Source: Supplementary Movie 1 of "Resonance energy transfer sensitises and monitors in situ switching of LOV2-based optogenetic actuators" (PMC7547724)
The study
The authors attach different fluorescent proteins to tools built on LOV2, a blue-light-sensing protein domain, and ask whether the tag affects how the tools respond to light in living cells.

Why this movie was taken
It is one of six movies showing the raw behaviour of a set of test constructs, each with a different tag or linker. Here cultured rat hippocampal neurons, infected with an AAV virus, express mTq2-optoNES: the cyan fluorescent protein mTurquoise2 with a nuclear localisation signal, fused to LOV2 and a nuclear export sequence designed to be masked in the dark and exposed by blue light. The grey-scale signal shows where this fusion protein is; brighter means more of it. mTurquoise2 is excited with 438 nm light, which also activates LOV2. Single panel, widefield fluorescence, 40x objective; about 0.30 µm per pixel if the file was not rescaled. No clock or scale bar is visible in the frames supplied, and the frame interval is not stated for this movie.

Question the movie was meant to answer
Does the distribution of the fusion protein within the neurons change during exposure to blue light, and if so, how and how fast?

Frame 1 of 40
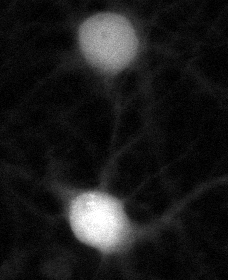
Two hippocampal neurons hold mTq2-optoNES throughout their somata, with at most a modest nuclear excess, so import and export are not far apart. Each sharply bounded body is a whole soma about 19 µm across, and no nuclear border stands out inside it. The nuclear region is only about 1.1 times as bright as nearby cytoplasm in the upper neuron and at least 1.2 times in the lower one, whose centre saturates. Greater cell thickness there could account for part of that. The lower neuron contains more fusion protein, probably because AAV delivery and expression vary between cells. The dendrites are faintly labelled. A small spot about 8% dimmer in the upper soma could be a nucleolus that partly excludes the protein.

From other work, importins recognise the nuclear localisation signal and carry such cargo in through nuclear pores. In the dark, LOV2's C-terminal Jα helix packs against its core and hides the export sequence. Blue light bonds the flavin to a cysteine within microseconds and the helix unfolds soon after (PMC11324726). CRM1 can then bind the exposed sequence; a similar tool left HEK cell nuclei with half-times under a minute (PMC4748110).

Because 438 nm light both images mTurquoise2 and activates LOV2, this frame already begins the stimulus, but transport has probably had little time to respond. The test is whether nuclear signal falls while cytoplasmic signal rises; bleaching would dim both.

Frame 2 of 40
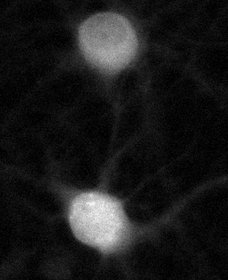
Both neurons have begun exporting mTq2-optoNES from the nucleus within a single frame interval, and each nucleus has lost about a fifth of its signal. In the upper neuron the balance has already tipped: a rounded nucleus now stands out at about 0.86 times the brightness of the crescent of soma below it, which has gained about 5%. In the lower neuron, the bright centre has faded more than its rim, and the signal is now nearly even, with a brighter patch near the thick dendrite's base. Bleaching alone should dim nucleus and cytoplasm by similar fractions, so this pattern favours export, though bleaching may add to the loss, since the lower cell's cytoplasm also dims slightly.

Blue light has probably unmasked the export sequence, letting CRM1-driven export outpace continuing import. The dendrites show no gain yet; exported protein probably has yet to spread into them. Without a frame interval, the rate in seconds cannot be given.

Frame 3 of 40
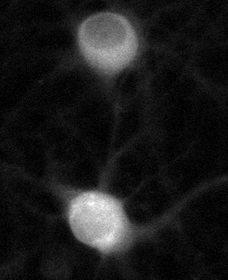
Both neurons keep exporting mTq2-optoNES, and the lower one has now joined the upper in holding less in the nucleus than in the cytoplasm around it. In the upper neuron the eccentric nucleus loses another 16% and becomes a clearly outlined disc, ringed by a thin cytoplasmic rim and the thick crescent of soma leading to the dendrite. The lower nucleus loses about 10%, and cytoplasm on opposite sides of it, including near the thick dendrite's base, stays brighter. Cytoplasm in both somata gains about 5% over the same interval. Nuclear loss paired with cytoplasmic gain is what relocation predicts and bleaching cannot produce.

The slower step in the lower cell could mean that its larger pool is straining the export machinery; without saturation, both nuclei should lose similar fractions per interval. Cytoplasm above and below the nucleus also adds blur in widefield and could hide some of the loss. That blur, together with continuing import, probably explains much of the remaining nuclear signal. The dendrites have gained little, if anything, so most exported protein probably remains in the soma.

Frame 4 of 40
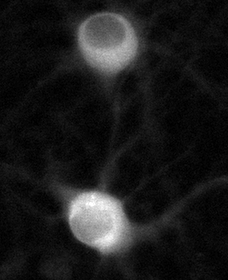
Both neurons continue exporting mTq2-optoNES, and neither has slowed noticeably. The upper nucleus loses about 14% of its signal, nearly the same fraction as in the previous interval, which is what a constant export rate acting on a shrinking pool would give. The lower nucleus loses about 9% and emerges as a dimmer disc pressed against the side of the soma away from the thick dendrite. Cytoplasm in both somata brightens by another 6–7%, most clearly near that dendrite's base, so protein leaving the nucleus is collecting there.

The brightest patches in the lower soma stay in place, so they probably mark thicker or organelle-poor cytoplasm, though local accumulation is possible.

The dendrites of both cells are brightening too, by roughly a tenth above their surroundings since the first frame. Exported protein is therefore probably already spreading out of the somata.

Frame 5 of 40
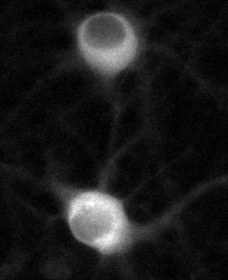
Both neurons are still clearing mTq2-optoNES from their nuclei at similar pace: the upper nucleus loses about 16% of its signal and the lower about 13%. The lower cell's step has grown, and the border of its nuclear disc sharpens, while cytoplasm in both somata, including the patch near the thick dendrite's base, holds its brightness. Loss confined to the nucleus again points to export rather than bleaching. The upper nucleus is now less than half as bright as its cytoplasm, and the lower about two-thirds.

The cytoplasm has stopped gaining although the nuclei keep emptying. Outflow into the dendrites, slight bleaching, or both could offset what arrives.

The lower neuron remains behind the upper. Saturated export, a thicker cytoplasmic layer blurring over its nucleus, or a real difference in import or export rate could each explain that.

The dendrites keep the gain they made by the previous frame, and any further rise over this one interval is within noise.

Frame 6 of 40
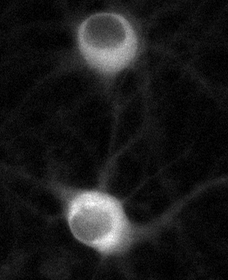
Both neurons are still exporting mTq2-optoNES, and each nucleus loses about another 14% of its signal against cytoplasm that stays bright. The upper nucleus falls to about 0.4 times its cytoplasm, so it has covered roughly nine-tenths of the change from its starting ratio if it settles near one third; the lower has further to go, at a little over half.

The lower nucleus is not equally dim throughout: it is darkest where it presses against the cell edge and lighter toward the thick cytoplasm. A soluble protein should mix across a nucleus within seconds, so this gradient probably comes from cytoplasm lying above or below it and blurring in under widefield. That favours overlying cytoplasm as part of the reason this nucleus looks less empty than its neighbour, without ruling out slower export.

The dendrites of both cells continue to brighten gradually, and are now nearly a fifth above their starting level relative to their surroundings. The rise appears in broad and narrow dendrites together, which suits spreading protein better than a focus shift.

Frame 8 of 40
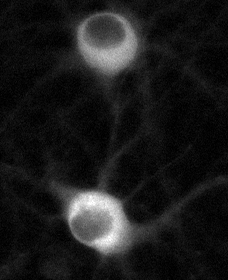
Both neurons are still losing mTq2-optoNES from the nucleus, but the fast phase is ending. Over these two intervals the upper nucleus loses only about another 10% and sits near 0.36 times its cytoplasm. The lower nucleus loses about 15%, roughly half the pace of the previous intervals. Slowing is expected as the nuclear pool shrinks: CRM1 has less cargo to carry out while importins keep returning protein from the cytoplasm. Some LOV2 also reverts to its dark state between photon absorptions, so not every molecule exposes its export sequence at once, and a residual nuclear pool is likely even under sustained light.

The lower nucleus remains darkest against the cell edge and lighter toward the thick cytoplasm. The persistence of this gradient supports overlying cytoplasm as its source.

Somatic cytoplasm stays bright, so bleaching is still minor. The dendrites of both cells have gained further, to more than a quarter above their first-frame level relative to local background. This gain tracks the loss from the nuclei, so exported protein is probably spreading into the arbor.

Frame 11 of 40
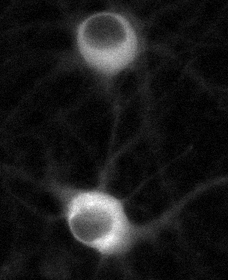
Both neurons are finishing the redistribution of mTq2-optoNES and reaching a plateau in which export roughly matches import. Over these three intervals the upper nucleus loses a last 10% and settles at about one third of its cytoplasm's brightness by frame 9. The lower nucleus is later: it loses about 15% more in its darkest part, falling from 0.46 to 0.39 times the cytoplasm, in ever smaller steps. The plateau is probably dynamic: under continued 438 nm exposure, importins keep returning protein that CRM1 carries out again. A small pool that never exposes its export sequence, or blur from overlying cytoplasm, could also leave signal over the nucleus. In other work, widefield imaging showed only half the nuclear drop seen by confocal for this reason (PMC4748110).

The somatic cytoplasm dims by about 3% in both cells while the nuclei do not brighten, so re-import is not the cause. Slow bleaching is a likely explanation. The dendrites stop gaining and stay about a quarter above where they began, so part of the exported protein has probably moved into them.

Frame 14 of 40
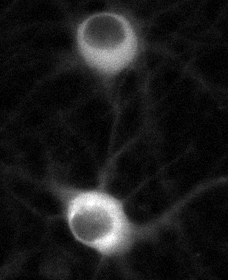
Both neurons hold their plateau, with mTq2-optoNES kept low in the nucleus as export and import stay nearly matched. The nuclear-to-cytoplasmic ratio stays at about 0.33 in the upper cell and 0.38 in the darkest part of the lower nucleus, and neither nucleus refills. Because the nuclear localisation signal should still drive import, the lack of refilling suggests that the 438 nm exposures keep enough LOV2 in its lit state to sustain export. In other work, LOV2 reverts to the dark state with a time constant near 55 seconds (PMC3867380), but nuclear refilling of a similar tool took about 15 minutes (PMC4748110), and this movie has no dark period to test either.

The lower soma's brightest patches stay in the same places, although soluble protein should have mixed by now. This supports frame 4's reading of thicker or organelle-poor cytoplasm over lasting accumulation of fusion protein. Nuclei and cytoplasm of both cells end 2–6% brighter together, which points to illumination or detection rather than transport, and shows no bleaching over these intervals. The dendrites keep their earlier gain.

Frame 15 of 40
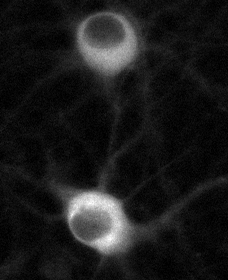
Neither neuron visibly redistributes mTq2-optoNES over this interval, so export and import remain closely matched. Both nuclei stay dimmer than the surrounding somatic cytoplasm and neither refills, which fits continued exposure of the export sequence under the 438 nm light.

The somata dim slightly as a whole: the lower cell's cytoplasm falls about 6% and the upper's about 4%, and both nuclei fall with them, so the nuclear-to-cytoplasmic ratio does not move. Return to the nucleus therefore does not explain the loss. Bleaching of mTurquoise2 could, but a one-frame drop in every compartment, directly after a bright frame, is likelier to be a change in illumination or focus. The dendrites hold the gain they made while the nuclei emptied.

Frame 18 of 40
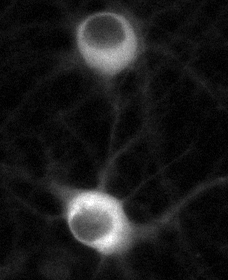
Both neurons hold mTq2-optoNES at the same balance, with no visible net movement between nucleus and cytoplasm over these three intervals. Neither nucleus refills or empties further, so CRM1-driven export is still probably offsetting import under the repeated 438 nm exposures.

The two cells offer a rough comparison. The lower neuron has more fusion protein in its cytoplasm and also more signal over its nucleus, so the nuclear-to-cytoplasmic ratio is not very different: about 0.33 in the upper cell and 0.37 in the darkest part of the lower nucleus. If the larger pool were strongly saturating export, its nucleus should stay disproportionately full. The comparison therefore weakens saturation as an explanation for the lower cell's slower clearing, although overlying cytoplasm blurs into both nuclei.

The dimming noted at frame 15 reverses, with cytoplasm and nuclei of both cells regaining 3–7% together, so it was not bleaching. The dendrites stay above their starting level, with no clear further rise.

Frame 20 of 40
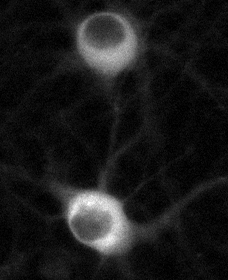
Neither neuron shows net movement of mTq2-optoNES between nucleus and cytoplasm over these two intervals, so the light-driven balance of export and import holds halfway through the movie. Both nuclei keep their outline and stay dimmer than the surrounding cytoplasm, and neither refills.

The somata fade slightly: the lower cell's cytoplasm by about 7% and the upper's by about 4%, with both nuclei falling by about 5% alongside and no matching gain in the dendrites. Bleaching of mTurquoise2 could do this, but the drop starts from a bright frame and similar drops have already reversed, so a change in illumination or focus is at least as likely. Either way, the balance itself need not shift: protein that keeps cycling through the nuclear pores shares any bleaching between compartments, lowering total signal while leaving the nuclear-to-cytoplasmic ratio unchanged, as it is here. The ratio is therefore the safer readout of LOV2's response from here on.

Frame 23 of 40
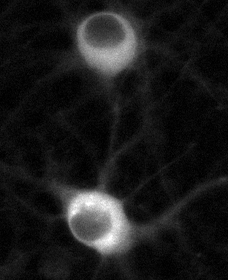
Neither neuron shows net movement of mTq2-optoNES between nucleus and cytoplasm over these three intervals, so export and import stay closely matched. The nuclear-to-cytoplasmic ratio does not change in either cell beyond frame-to-frame noise. This is probably still a dynamic balance, with repeated 438 nm exposures keeping enough export sequence unmasked to offset import.

The lower soma's cytoplasm brightens by about 6% and the upper's by about 3%, and both nuclei brighten by a similar or slightly larger fraction, so renewed export is not the cause. Because bleached mTurquoise2 should not recover like this, most of frame 20's fade was probably a fluctuation in illumination or focus shared by both cells. Slow bleaching may still lie beneath these fluctuations. The dendrites show no further clear gain over that made in the early frames.

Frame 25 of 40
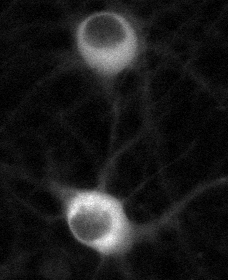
Neither neuron moves a visible net amount of mTq2-optoNES between nucleus and cytoplasm over these two intervals, so export and import remain balanced under continued blue light. Both nuclei keep their outline and stay well below the somatic cytoplasm, with no sign of refilling.

Both somata dim slightly again, by about 6% in the lower cell's cytoplasm and 4% in the upper's, and the bright patch beside the lower nucleus softens in place. Both nuclei dim by similar fractions, so re-import is not the explanation. Because every compartment falls together, illumination or focus is the likeliest cause. Slow bleaching of mTurquoise2 may contribute, but the signal has already fallen and recovered several times, so a two-frame dip cannot establish it. The dendrites stay near their plateau, and give no sign that new outflow from the soma explains the dip.

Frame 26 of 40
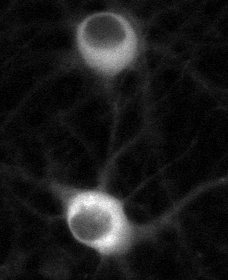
Neither neuron shows net movement of mTq2-optoNES between nucleus and cytoplasm over this interval, so CRM1-driven export probably still offsets import. Both nuclei stay well below their somatic cytoplasm, and the ratio between the two does not change.

Both somata look brighter, by about 5% in the lower cell's cytoplasm and 3% in the upper's, and the nuclei brighten by 4–6% with them, so a new wave of export is not the cause. A change shared by all compartments points to illumination or image quality rather than protein redistribution. The dimming noted at frame 25 has therefore reversed, and it should not be counted toward bleaching of mTurquoise2.

Small bright points now resolve at the inner edge of the lower cell's cytoplasm, beside the nucleus. They are probably uneven cytoplasm, and one frame cannot show that the fusion protein is clustering. The dendrites keep the gain they made early on, with no convincing change over this one interval.

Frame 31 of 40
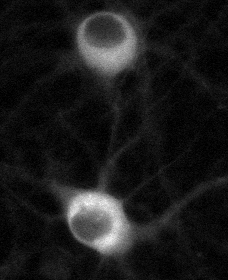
Both neurons keep mTq2-optoNES at the same nuclear-to-cytoplasmic balance over these five intervals, with neither nucleus visibly refilling or emptying. Export is therefore probably still offsetting import, with no sign that the response to repeated 438 nm light is failing.

The lower soma's cytoplasm ends about 7% dimmer, mostly from the middle of the interval onward, and the upper crescent about 3%. The nuclei lose about 7–8%, so the ratio barely moves, and the dendrites gain nothing, which argues against re-import or outflow. Because all somatic compartments in both cells lose signal and stay down for several frames, slow bleaching of mTurquoise2 is now more plausible than after frame 26, though that was a bright frame and exaggerates the step. Illumination and focus may still contribute.

The small bright points beside the lower nucleus do not persist as distinct spots, which weakens any reading of them as stable clusters of the fusion protein.

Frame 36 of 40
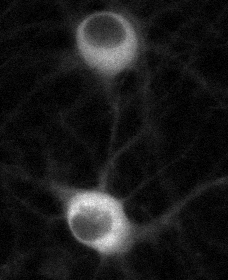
Neither neuron shows net movement of mTq2-optoNES between nucleus and cytoplasm over these five intervals, so the light-driven balance of export and import persists near the end of the movie. Both nuclei stay well below their somatic cytoplasm and neither refills, so repeated 438 nm exposure is probably still keeping enough export sequence available to CRM1.

Cytoplasm in both somata ends about 3% dimmer, unevenly from frame to frame and lowest around frame 33, while the nuclei change by no more than about 2%. The two cells falling together fits slow bleaching of mTurquoise2, but the step is no larger than the usual fluctuation. The lower cell's thin process fades while the fine process running from below the upper soma toward the lower cell becomes clearer, so focus may contribute.

Both somata and nuclei keep their size and outline, with no swelling or blebbing to suggest overt light damage, although subtler stress would not show here.

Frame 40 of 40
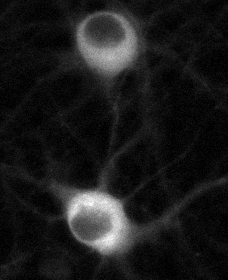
Both neurons end the movie with mTq2-optoNES held at the export-dominated balance they reached within roughly the first dozen frames. Over these four intervals neither nucleus visibly refills or empties, and the nuclear-to-cytoplasmic ratio stays near 0.33 in the upper cell and 0.37 in the darkest part of the lower nucleus, so CRM1-driven export is probably still offsetting import while 438 nm exposures continue.

Cytoplasm in both neurons regains about 5–6%, most visibly in a patch between the lower nucleus and the dendrite pointing toward the upper cell. No comparable loss from either nucleus supplies that gain, and the thin process beside the lower soma sharpens, so illumination or focus is likelier than new export. Frame 36's dimming is therefore weak evidence for bleaching, although both somata have lost about 5% on average since frame 12.

Across the movie, the nuclear loss with cytoplasmic gain in the early frames shows that the fusion protein relocates, and the later plateau shows that the shift lasts. The dendrites brightened by about a third as the nuclei emptied and kept that gain, so some exported protein probably reached them. Without a dark period or a light-insensitive control, the movie cannot show reversal or prove LOV2 dependence.

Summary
Each neuron sets the location of mTq2-optoNES by a contest between import through the nuclear localisation signal and export through the LOV2-gated export sequence. From other work, blue light unfolds LOV2's Jα helix, which lets CRM1 bind the export sequence (PMC4748110). At frame 1 the fusion fills both somata, with nuclei only about 1.1–1.2 times as bright as cytoplasm. One interval later both nuclei have lost a fifth of their signal, and by frame 3 both hold less than the surrounding cytoplasm. Somatic cytoplasm brightens over frames 3–4. The nuclear-to-cytoplasmic ratio then falls smoothly, with a half-time of about 1.6 intervals in the upper neuron and 2.3 in the lower, to plateaus near 0.33 by frame 9 and 0.37 by about frame 12. The dendrites brighten by roughly a third over the same early frames and stay so. To frame 40 neither nucleus refills, so export probably keeps offsetting import while 438 nm exposures continue. Later brightness changes are mostly shared by nuclei and cytoplasm of both cells, so they reflect illumination, focus and a slow loss of about 5%, probably bleaching. The frame interval is not stated, so these times cannot be converted to seconds.

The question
Yes: the fusion protein moves from nucleus to cytoplasm in both neurons during blue-light exposure. The shift starts within one interval, reverses the nuclear-to-cytoplasmic balance by frame 2 in the upper cell and frame 3 in the lower, is about 90% complete by frames 6–8, and lasts to frame 40. Frames 1–6 show it best. Nuclear loss accompanies cytoplasmic gain in both cells at frames 3 and 4, which bleaching alone cannot produce. The movie answers whether and how clearly, but how fast only in frames and at one light dose. With two cells, no dark period and no light-insensitive or untagged control, it cannot establish LOV2 dependence, reversibility, or any effect of the tag.

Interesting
First, the fusion is nearly even across the soma at frame 1, rather than strongly nuclear. In the companion movie of mTq2-spacer-optoNES, which carries three localisation signals, nuclei start two to three times brighter than cytoplasm. That fits weaker import here, but a leaky export sequence in this construct or earlier light remain possible, and overlying cytoplasm blurs in. The observation is fairly sure; the cause is open. Confocal imaging of dark-kept cells, with a LOV2 dark-locked mutant and CRM1 inhibition by leptomycin B, would separate these.

Second, the brighter neuron clears its nucleus at about two-thirds the rate of its neighbour, yet ends with roughly similar contrast. Expression level, transport capacity or overlying cytoplasm could cause this. Confidence is moderate for the lag and low for the cause. Fitting background-corrected export curves against expression in many neurons would test it.

Third, the dendrites gain signal as the nuclei empty, in every broad dendrite measured. Spread of exported protein is the likeliest cause. A dendrite in the YPET companion, where the fusion starts cytoplasmic, shows no such rise, and one in the mScarlet companion does. Confidence is moderate, because light could also brighten mTurquoise2 slightly by reducing energy transfer to LOV2's flavin, and focus may contribute. Comparing the rise with a dark-locked or export-blocked mutant, plus photobleaching recovery at the dendrite base, would distinguish these.

